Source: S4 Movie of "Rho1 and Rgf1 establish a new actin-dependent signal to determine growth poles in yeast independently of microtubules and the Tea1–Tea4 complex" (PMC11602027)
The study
The authors work with the rod-shaped fission yeast Schizosaccharomyces pombe, which grows at its cell ends. They use mutants, drugs and stresses to ask how cells choose where to grow, and what part is played by Rgf1 (an activator, or GEF, of the GTPase Rho1), actin, microtubules and the end-marker proteins Tea1 and Tea4.

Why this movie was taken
It follows wild-type cells recovering from osmotic stress, and is the counterpart of a movie of cells lacking Tea1. Cells were treated with 0.6 M KCl for 1 h, then washed and allowed to grow without stress while filmed. Green is Rgf1-GFP; red is LifeAct-mCherry, which marks actin. Single panel; each frame is a maximum-intensity projection of 4 Z-slices 0.6 µm apart, one frame every 3 min for 42 min (15 frames). No clock is printed; the exact delay between wash and first frame is not stated. Scale bar 2 µm.

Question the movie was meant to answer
Where in the cell are Rgf1 and actin during recovery from the stress, and does the distribution of either change over time?

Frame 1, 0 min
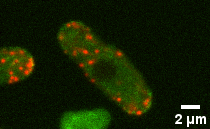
The fission yeast cell is a rod that grows only at its ends, where Rgf1 activates the GTPase Rho1, which in turn stimulates synthesis of the wall's β-glucan. Actin works alongside it: cables guide secretory vesicles to the tip, and patches, the LifeAct dots seen here, are sites of endocytosis that normally crowd around growing ends. From other work, microtubules carry Tea1 and Tea4 to the ends as landmarks. Hyperosmotic KCl draws water out, lowers the turgor that drives growth and disperses the polarity machinery; after washout, the cell must choose again where to grow. This wild-type cell, with its landmarks intact, shows how that choice is normally made.

At the start, the central cell is only partly polarized. Its actin patches lie at both ends but also along the flanks and through the middle, so endocytosis is not confined to the tips. Rgf1 is mostly cytoplasmic, with only a faint cortical rim at the ends, and is low in a round central region, probably the nucleus. The neighbour's visible end has a denser actin cluster beside a thin Rgf1 rim, perhaps because it is recovering sooner. The uniformly bright cell without LifeAct dots is probably dead or unhealthy, so I would not interpret its signal.

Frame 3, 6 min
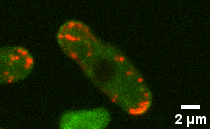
The central cell is gathering endocytosis at both ends, more tightly at one. Within the last 2 µm or so of the two ends, LifeAct patch signal rises from under half of the cell's total at 0 min to about three-quarters at 6 min. The end nearer the neighbour gains several clusters by 3 min, while at the far end scattered patches fuse into a nearly continuous crescent by 6 min, already forming at 3 min. One flank beside the nucleus is almost cleared, though a few patches persist along the opposite side. Because a patch lasts only about 20 s in other work (PMC6977972), this is probably new patches assembling at the ends rather than old ones migrating there. Patches also looked fainter overall at 0 min, so focus may exaggerate the gain.

The near end keeps a short row that may be clustered patches or part of a cable. Faint strands along its flanks look like cables, which could carry vesicles tipward.

Rgf1 changes little: a weak rim persists at both ends without matching the rise in actin. Actin clustering therefore does not require a visible surge of Rgf1. No tip extension is evident yet.

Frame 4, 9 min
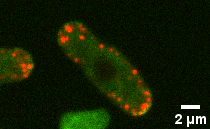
The central cell keeps its endocytic bias toward the ends, but the arrangement within each end keeps changing. At the end farther from its neighbour, the continuous crescent has become separate patches spread over the tip and onto both shoulders, with one larger cluster at the tip. The flank beside the nucleus that had cleared is still almost bare; the opposite flank now carries a row of patches. Taken over the whole cell, the ends still hold about 70% of the patch signal, so the looser crescent is a local rearrangement rather than a loss of polarity.

At the opposite end, the internal row is gone and bright clusters now sit near the tip. Since 3 min spans many patch lifetimes, these are probably new endocytic sites, so both ends can attract them. Whether the row was patches or cable remains unresolved.

Rgf1 still forms only a faint rim at both ends of this cell, and also at the neighbour's tip. That persistence despite actin turnover suggests the ends remain marked, perhaps through Tea1 and Tea4, which are not imaged. Neither cell has measurably elongated.

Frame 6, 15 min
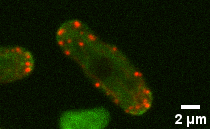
The central cell is still using both ends as sites of endocytosis, with about two-thirds of its patch signal there and no lasting concentration at either. At the end farther from its neighbour, actin re-formed a near-continuous crescent at 12 min, then broke into smaller patches by 15 min. At the other end, patches bunched near the tip at 12 min and then spread around the dome and shoulders. With patches turning over in tens of seconds, each frame samples a new set, so what persists is the bias toward the ends. Patches also return at 12 min to the flank beside the nucleus that had been bare, while the opposite flank thins, so clearing of a flank is reversible. Faint strands along the sides, clearest at 12 min, are probably cables.

Rgf1 remains a weak rim at both ends and at the neighbour's tip. The central cell's rims begin to stand out slightly, mainly because its cytoplasm grows paler, partly by bleaching. At the far end Rgf1 is visible at the tip even where patches have thinned, so its cortical retention probably does not depend on dense local patches at each moment. Any tip extension is too small to separate from drift.

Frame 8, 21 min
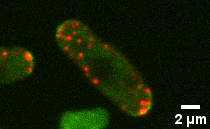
The central cell now starts to lengthen as Rgf1 begins to stand out at both tips. It grows from about 12.8 µm at 15 min to 13.0 µm at 21 min after staying nearly flat until then, so tip growth is probably restarting, although turgor recovery could contribute. At the end farther from its neighbour, actin patches re-form a bright crescent at 18 min, then resolve into a few large clusters by 21 min, with Rgf1 along the adjoining cortex. Overlap in the projection does not show that they bind each other. The opposite end behaves differently: its patches gather near the tip at 18 min, then scatter behind it and along the flank beside the nucleus, which had cleared again at 18 min.

Even so, Rgf1 is a clearer rim on that end's shoulder at 18 and 21 min, which supports its retention without dense patches. The neighbour's tip also gains a stronger Rgf1 spot beside an actin cluster. These gains are modest and need to persist. If they do, they could locally raise Rho1 activity for wall synthesis.

A long strand along one flank at 18 and 21 min strengthens the cable reading, though cables probably renew between frames.

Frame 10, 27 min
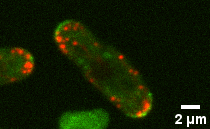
The central cell is holding Rgf1 at both tips and elongating there, while endocytosis keeps shifting around them. At the end nearer the neighbour, the Rgf1 rim seen at 18-21 min has persisted and strengthened into an arc over the tip and shoulder, and the far end's rim brightens equally. Patches beside the near arc clustered at the tip at 24 min, then mostly on the other shoulder by 27 min, leaving part of the arc with few patches. This suggests that Rgf1 is held by something longer-lived than local patches, perhaps landmarks or membrane phosphoinositides, which its localization is known to need (PMC9697909). The same review reports that Rgf1 localization depends on actin, so cables or time-averaged patches could still matter.

At the far end, patches spread over the dome at 24 min and regrouped into a crescent by 27 min, while Rgf1 stayed along the cortex. The neighbour shows a similar regrouping. Flank patches persist, so polarization is incomplete.

Faint Rgf1 patches beside the presumed nucleus appear only at 27 min; their identity is unclear. The cell is now about 13.2 µm long, roughly 0.2 µm more than at 21 min, and both ends have extended about equally since the start, as expected for bipolar growth.

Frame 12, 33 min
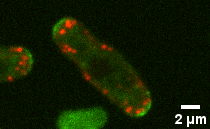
The cells now hold Rgf1 as stable caps at their tips, while endocytic actin keeps changing place beneath them. At the central cell's end nearer the neighbour, the Rgf1 arc persists at 30 and 33 min. The patches that lined its shoulder at 30 min are gone by 33 min, leaving a few large ones near the apex and a group well behind the arc. The neighbour's Rgf1 spot broadens into a cap as its patches come to lie mostly behind the rim. Rgf1 therefore does not track the patches present at each moment, though cables, unseen landmarks or patches formed between frames could still help retain it.

At the far end, patches bunch at the tip at 30 min and separate by 33 min, while Rgf1 stays. Flank patches thin, then return. The presumed perinuclear Rgf1 patches have vanished by 30 min, but one is visible again on the same side of the nucleus at 33 min, so they come and go.

The central cell has lengthened by a further 0.1-0.2 µm, to about 13.3 µm, which field drift cannot explain. Growth continues from both tips, perhaps through Rho1-driven wall synthesis. The cell has not widened as it lengthened, so swelling from turgor recovery is unlikely to be the whole cause.

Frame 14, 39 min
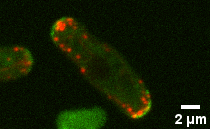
The central cell now brings endocytosis and Rgf1 together at both tips, as expected where wall synthesis and membrane recycling are coupled. At the end nearer the neighbour, patches that were set back from the Rgf1 arc at 33 min line its inner face by 36 min, then bunch into one large cluster under part of it by 39 min. Rgf1 still extends along the shoulder beyond that cluster, so the stable cap probably marks the domain within which patches come and go. At the far end, patches regroup along the Rgf1 cap and form a crescent by 39 min.

Flank patches are now fewer in the far half but persist from the nucleus toward the other end, so polarization remains uneven.

The central cell is about 0.2 µm longer than at 33 min, at 13.5 µm and without widening, so growth continues, though the step is too small to divide between the two ends. The neighbour's cap aligns with actin at 36 min, then both dim; the dead cell dims in the same frame, so focus or illumination is the likely reason. A strand reaching the neighbour's tip is probably a cable.

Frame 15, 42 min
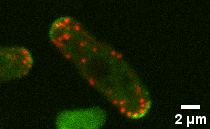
The central cell ends the movie with Rgf1 held at both tips, while its endocytic sites are still being redistributed. At the end nearer the neighbour, the large actin cluster has given way to a short row under the arc, an apical patch and others set well back, yet Rgf1 still spans the dome. At the far end, the crescent has resolved into separate patches lining the Rgf1 cap. The neighbour's Rgf1 rim and tip patches are clear again, so their dimming at 39 min was temporary.

Patches are again scattered along both flanks, so the thinning in the far half did not last. Over 42 min, the two markers have followed different courses: actin gained its bias toward the ends within the first 6 min and has fluctuated since, whereas Rgf1 progressed later and gradually from faint rims to steady caps. Stable Rgf1 probably keeps Rho1-driven wall synthesis at the old ends; whether Tea1 anchors it needs the mutant comparison. The cell is now about 13.6 µm long, roughly 0.9 µm more than at the start and shared about equally between the ends; the last 0.1 µm, gained since 39 min, is at the limit of what can be resolved.

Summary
Fission yeast grows from its ends, where Rgf1 activates Rho1 to promote wall synthesis while actin cables bring vesicles and actin patches carry out endocytosis. After osmotic stress, this wild-type cell resumes its old growth axis in two steps. At 0 min, Rgf1 is mostly cytoplasmic with faint rims at the ends, and actin patches occupy both ends, the flanks and the middle. By 6 min, the ends' share of patch signal has risen from under half to about three-quarters; it then fluctuates between about 60 and 80%. Rgf1 becomes clearer at both tips from about 15-21 min, forms an arc at the end nearer the neighbour by 27 min, and persists as caps from 33 to 42 min. Patches keep clustering and scattering around these caps and still dot the flanks at 42 min.

The central cell stays near 12.7 µm long until 12-15 min, then lengthens steadily to about 13.6 µm, shared about equally between the ends. It is little wider at the end, so bipolar growth has very probably resumed, although turgor recovery could contribute.

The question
Rgf1 is at both tips of the central cell throughout, and at the neighbour's visible tip. Relative to the cytoplasm, the central cell's tip signal rises from about 0.7 to 1.7-2.1, with 15-36 min as the transition. Actin is enriched at the same ends from 6 min but never confined to them: flank patches remain to 42 min, and after the early gain tip clustering shows no lasting trend. No ectopic Rgf1 cap forms on the sides. In the companion movie, the tea1Δ cell instead forms a bright lateral Rgf1 cap by 9 min, with dense actin beneath it, and a branch grows there.

The movie answers clearly for location and the Rgf1 trend in this cell, but only partly in general. It follows one whole cell and lacks frames before the stress or the wash. The mutant contrast fits a role for Tea1 in keeping Rgf1 at the ends, but rests on one main cell per movie.

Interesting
1. Rgf1 caps outlast rearrangements of the patches beneath them (27-42 min), so Rgf1 may not need dense patches at each moment. Confidence is moderate: patches last only about 20 s (PMC6977972), and Rgf1 localization is reported to depend on actin (PMC9697909), so cables or time-averaged patches could help. Test by acutely inhibiting Arp2/3 or the formin For3, with photobleaching of Rgf1.

2. Actin gains its bias toward the ends some 10 min before Rgf1 brightens, and elongation begins with the Rgf1 rise rather than the actin shift. Wall synthesis may therefore wait for Rgf1. Confidence is moderate for the order, since patches were fainter overall at 0 min and faint Rgf1 rims were already present, and low for the cause. Test with wall pulse-labelling and rapid Rgf1 depletion after washout.

3. Cytoplasmic Rgf1 falls by nearly half as the caps grow, more than the dead cell's roughly 13% dimming. The caps' gain is under a fifth of the whole cell's loss, so transfer from a shared pool cannot be the whole explanation; bleaching, dilution or turnover must contribute. In cells kept in 0.6 M KCl, Rgf1 leaves the surface by 15 min but returns by 60 min (PMC11561738). The faint rims here might therefore reflect the wash itself. Confidence is low. Test by imaging through the stress and the wash, with bleach correction.

